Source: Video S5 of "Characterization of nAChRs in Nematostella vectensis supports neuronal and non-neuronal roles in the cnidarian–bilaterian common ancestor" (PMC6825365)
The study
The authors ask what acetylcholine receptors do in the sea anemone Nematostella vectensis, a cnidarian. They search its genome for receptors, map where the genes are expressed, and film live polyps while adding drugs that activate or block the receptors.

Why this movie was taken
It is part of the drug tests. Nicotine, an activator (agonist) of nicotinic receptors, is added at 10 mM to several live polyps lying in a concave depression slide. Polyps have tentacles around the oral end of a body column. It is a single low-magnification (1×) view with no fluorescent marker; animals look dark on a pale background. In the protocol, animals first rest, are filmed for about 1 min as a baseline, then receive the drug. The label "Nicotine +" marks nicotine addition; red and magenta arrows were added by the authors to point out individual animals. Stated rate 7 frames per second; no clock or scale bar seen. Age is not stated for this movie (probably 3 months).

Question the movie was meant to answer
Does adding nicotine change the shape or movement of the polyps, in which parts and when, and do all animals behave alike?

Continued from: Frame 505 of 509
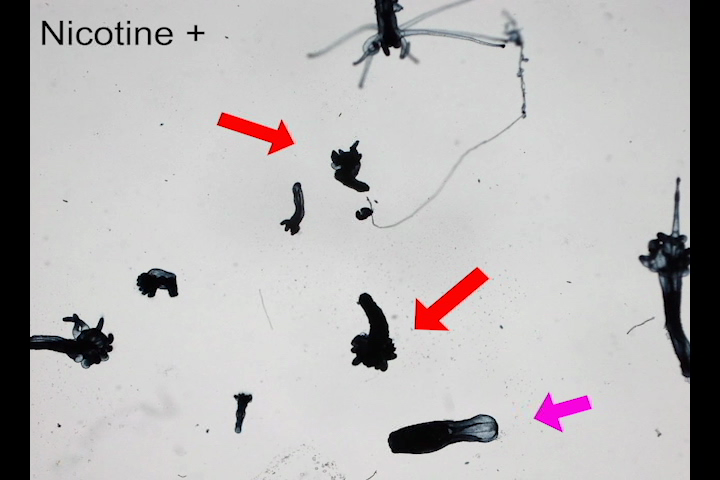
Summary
A *Nematostella* polyp moves by contracting muscle around fluid shared by its gut and tentacles. Nerve-net coordination and the muscle assignments come from other work (PMC4088927). The film is about 68 images, each repeated for seven or eight frames, so frames give order but not seconds; the real interval is unknown. Before nicotine (frames 1 to 90), eight of nine polyps kept long tentacles and columns moved slowly. Mixing swirls appeared at about frame 91, before the label at frame 106. One image after the swirls, tentacles shortened in the left-edge and right-edge polyps, then in the smallest and, by frame 137, the lower arrowed and small central ones. The small left polyp collapsed at about frame 159, and the lower arrowed animal shortened and darkened by frame 199. The upper arrowed polyp lost tentacles one by one from about frame 159, contracted its column at frame 279 and withdrew its last long tentacles by about frame 334. The top-edge polyp responded from about frame 319, incompletely. Early responders showed no clear recovery by the end.

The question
Nicotine addition was followed by tentacle contraction in all eight initially extended polyps (frames 1, 137, 219, 505). Columns changed too: the small left polyp lost about half its length, both polyps with matching arrows shortened, and the right-edge and smallest ones narrowed (frames 159, 219, 287). Animals did not behave alike: onset differed by dozens of images, column responses varied, and the right-edge and top-edge polyps kept long tentacles. The stout animal, already contracted, lost its oral stubs in one step and formed a lasting waist just after the swirls passed (frames 116, 124, 199), a probable column response. In the authors' control film, culture medium alone left most polyps extended, although one contracted and others swayed, so touch or flow explains at most part of this. After lidocaine, nicotine caused no obvious further contraction, which suggests excitable cells are needed, but those tentacles began short. Shape change is clear. Irritation by 10 mM nicotine remains possible, and the movie cannot show receptor specificity or separate muscle, nerve and stinging-cell targets, the last known to respond to nicotine (PMC7250568).

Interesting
First, tentacles within one crown contracted separately, sometimes skipping neighbours (frames 219, 421). This suggests local control, but uneven drug exposure is likely too. Puff nicotine with dye onto single tentacles, intact or cut off, with calcium imaging. Confidence is moderate.

Second, column and tentacle contraction came apart: the lower arrowed polyp withdrew most tentacles first, whereas the upper arrowed polyp folded its column with three tentacles still long (frame 287). They may have separate triggers or thresholds. I am fairly confident in the order, less in the cause. Apply nicotine to isolated columns and crowns at several doses.

Third, ring-like narrowing was held rather than travelling: the right-edge and stout waists stayed put to the end, and aboral ends narrowed and darkened in several animals (frames 219, 287, 505). Nicotine may lock circular muscle that normally makes peristaltic waves, though tilting or spontaneous movement could contribute. In the authors' acetylcholine film many tentacles lengthened again, unlike here, perhaps because acetylcholine is broken down and nicotine is not; the films' time scales may differ. Confidence is low to moderate. Track dye in the gut from the side, with vehicle and a nicotinic blocker, and wash out the drug to test recovery.

